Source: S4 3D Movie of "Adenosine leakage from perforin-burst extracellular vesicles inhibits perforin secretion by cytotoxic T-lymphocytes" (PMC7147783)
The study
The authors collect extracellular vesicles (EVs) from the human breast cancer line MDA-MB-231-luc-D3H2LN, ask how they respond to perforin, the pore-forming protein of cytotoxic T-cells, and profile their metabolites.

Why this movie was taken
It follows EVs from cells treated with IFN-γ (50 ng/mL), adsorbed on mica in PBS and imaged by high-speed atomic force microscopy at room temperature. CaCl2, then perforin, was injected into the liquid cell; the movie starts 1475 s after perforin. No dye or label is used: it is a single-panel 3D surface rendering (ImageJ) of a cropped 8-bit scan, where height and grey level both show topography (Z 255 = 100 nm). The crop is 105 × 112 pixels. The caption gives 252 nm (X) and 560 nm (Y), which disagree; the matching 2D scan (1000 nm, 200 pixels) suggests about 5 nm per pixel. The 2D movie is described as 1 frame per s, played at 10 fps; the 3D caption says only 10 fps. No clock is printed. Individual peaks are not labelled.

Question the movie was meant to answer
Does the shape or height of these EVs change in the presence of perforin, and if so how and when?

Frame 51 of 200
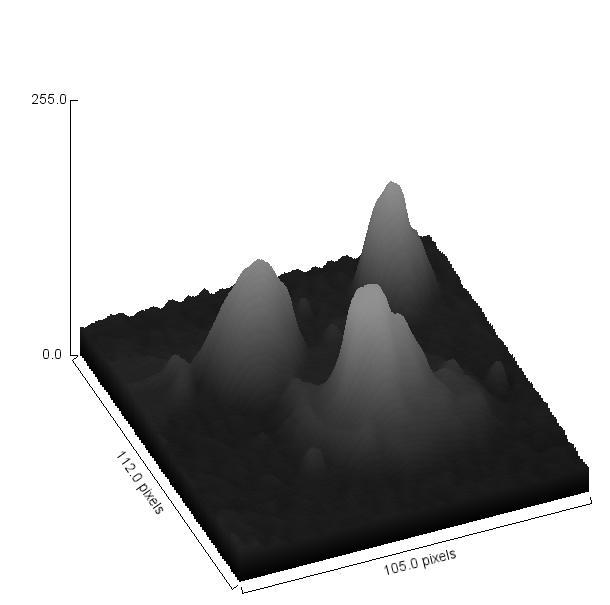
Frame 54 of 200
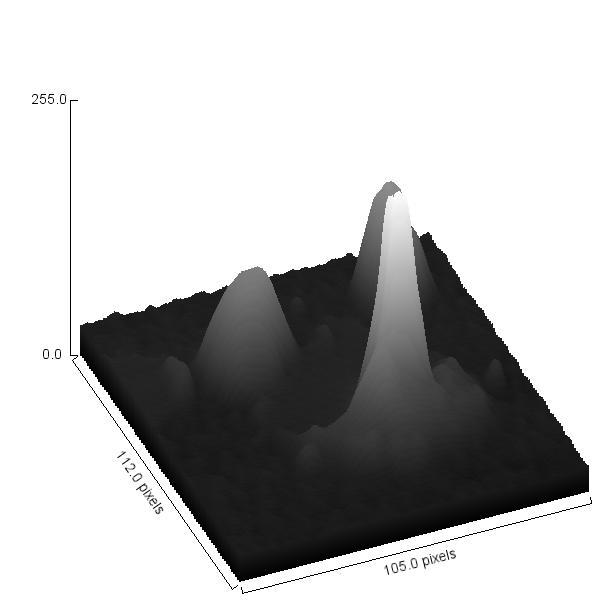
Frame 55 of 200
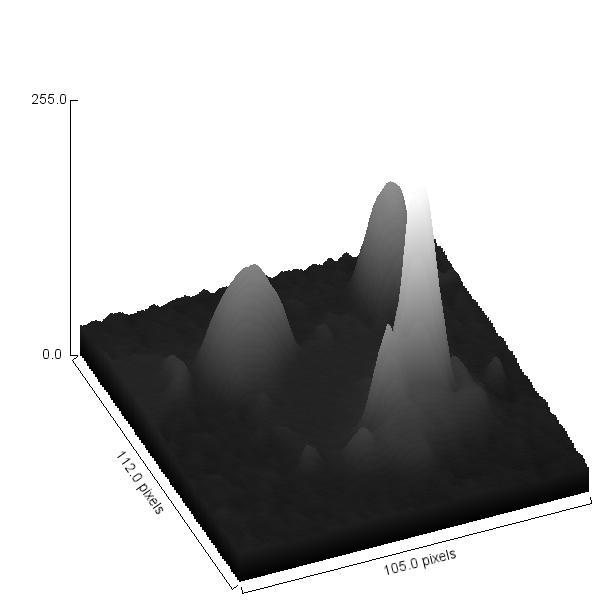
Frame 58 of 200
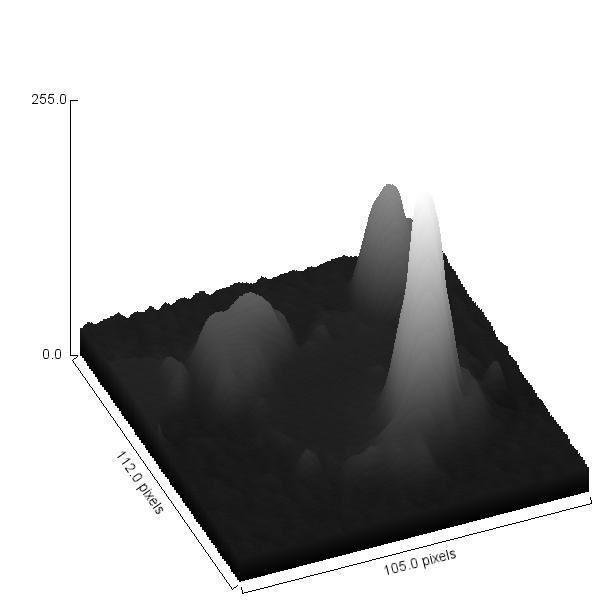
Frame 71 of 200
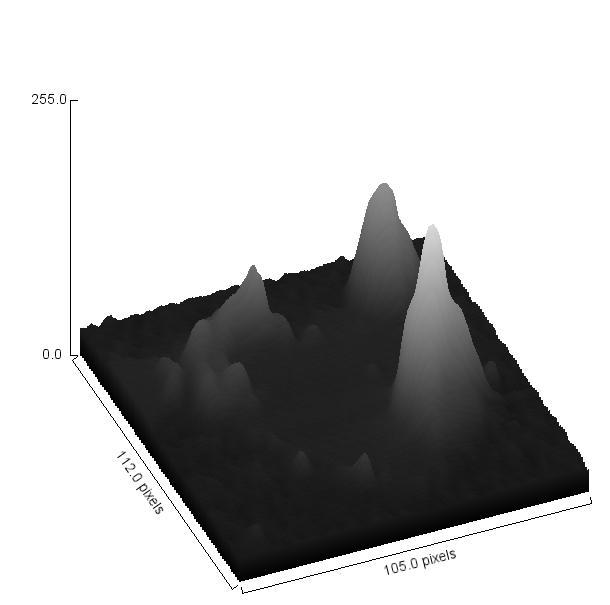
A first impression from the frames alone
Rupture passes to the touching neighbour after 6-7 frames, and both clear outward from their shared border. Seen: the nearest vesicle clears on the side facing the left one. About 6-7 frames later the left vesicle slumps on the side facing the nearest. The remains of each end up on opposite sides of one enlarging cleared floor, while the far vesicle keeps its height. Inference: the two may have been attached (hemifused or tethered), so one recoil loaded the other. Alternatively, membrane spreading from the first burst undermined the second, or released contents or perforin acted locally. Shared tip damage or chance remain possible with a single pair.

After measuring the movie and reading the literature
Vesicle bursts; touching neighbour shifts, then collapses
In one pair of touching tumour vesicles on mica, one tore open and spread as a membrane-thin film, and over the next six seconds its neighbour shifted slightly away and then collapsed; whether the first burst caused the second is untested.

First, what fails: the relay is seen in 1 of 3 first bursts that had a close neighbour, and no test here proves cause. In S2 the neighbour bursts about 148 s later, and the first tear faces away from it. In S3 neither neighbour fails in the 16 frames left.

The sequence itself is real. The S4 and S5 raw scans overlap pixel for pixel and give one 191-frame record of this field. The large near vesicle starts to open in frame 50, on the lines where the tip crosses its contact with the left vesicle, and by frame 51 its facing side is gone. The left vesicle holds its signal to frame 56, then falls from 118 to 91 in frame 57 and 53 by frame 65; the others do not change. The remains retreat in opposite directions.

Two details change the first reader's picture. During the wait the left vesicle's outer flank shifts about 1.1 px away from the border relative to three control vesicles, beyond all 25 earlier overlapping windows. The shift appears in frames 52-53; in frame 51 it is within noise. The larger change of the facing flank is partly loss of the overlapping skirt. Second, the enlarging floor is a flat sheet, about 2-3 nm by the colour bar and level with an older patch, not bare mica. That it is lipid is inferred.

The best explanation is edge-induced rupture, a known step in supported-bilayer formation, named for liposomes on silica in PMC2680641 and used again in PMC11869362. It needs no signal carried by perforin. Against it, the same sheet reaches the far vesicle, which stands for about 130 more frames, and the left vesicle stood beside an older patch for 50 frames. Contact alone is thus not enough.

Tip force is the strongest rival or accomplice: the authors state that EVs were destroyed depending on AFM settings, and two onsets lie under the tip. S1 vesicles, without perforin, did not burst in 307 frames and survived a scan failure, but they are a different EV type. Chance is about 1.5% for a named neighbour within seven frames, computed after the fact.

S2 Fig A prints the collapsed left vesicle without comment; no passage found discusses it. I score this as one well-resolved case of a known kind. It is a caution that bursts of touching vesicles on mica might not be independent; many pairs, rotated low-force scans and a no-perforin IFN-γ control are needed.

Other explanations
1. Tip-assisted, about 30%. For: the paper says 'Depending on the setting of AFM, EVs were destroyed'; 2 onsets (frames 50 and 188) begin on scan lines over the vesicle; streaks cross the left vesicle in frames 51 and 57. Against: the pair clears in opposite directions under one scan direction; other vesicles under the same tip stay whole; S1 vesicles survive a gross scan failure (other EV type, no perforin). The tip could start the first burst and the edge relay it. Test needed, cannot be run here: rotated or low-force scans.
2. Mechanical link (hemifusion, tether), about 8%. For: contact and a shift within 1-3 frames. Against: no link seen; the shift is away from the first vesicle and not resolved in the first frame.
3. Chance, about 12%. 2 bursts in 5 vesicles x 191 frames gives 1.5% for a named neighbour within 7 frames (1.8% with all 3 bursts). This is after the fact, from few events, and with 3 candidate events examined.
4. Released contents or local perforin, about 5%: no evidence either way.
5. Rendering or splice artefact, under 1%: present in raw 2D scans.

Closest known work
Nearest: PMC2680641 (opened passages), liposomes on SiO2: bilayer growth is driven mainly by 'SLB-edge induced (self-promoting) vesicle rupture'. Same: a patch edge ruptures adsorbed vesicles. Differs: pure lipid liposomes, silica, ensemble data, no perforin; it calls the role of neighbouring liposomes unclear.
PMC11869362 (opened passages): patch edges interact with adsorbed vesicles and patches spread; synthetic vesicles on silica.
PMC9097520 (opened passages): giant vesicles make flat patches, edges seen by AFM; about patch merging.
PMC3588056 (opened passages): bilayers on mica by AFM; no neighbour rupture in passages read. PMC5521307 (opened): no match.
Left as new: one time-resolved pair of cell-derived EVs on mica, with a small shift before collapse. No such report in open-access searches, which cover titles and abstracts only.

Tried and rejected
Withdrawn from my first draft: that the neighbour moves within one frame. After control correction the outer-flank step at frame 51 is only -0.25 px. Rejected: rendering or splice artefact; a simple one-way tip sweep (opposite clearing); the far vesicle as an untouched reference (the layer reaches it). Not usable: automatic patch-to-vesicle distances, and clipped facing-edge values before frame 51, because a vesicle's skirt mimics patch level; patch areas may include some skirt; slow shift of the far vesicle (controls also move); peak positions in the 3D rendering. The S1 area jump at frames 271-273 is scan failure, not bursting.

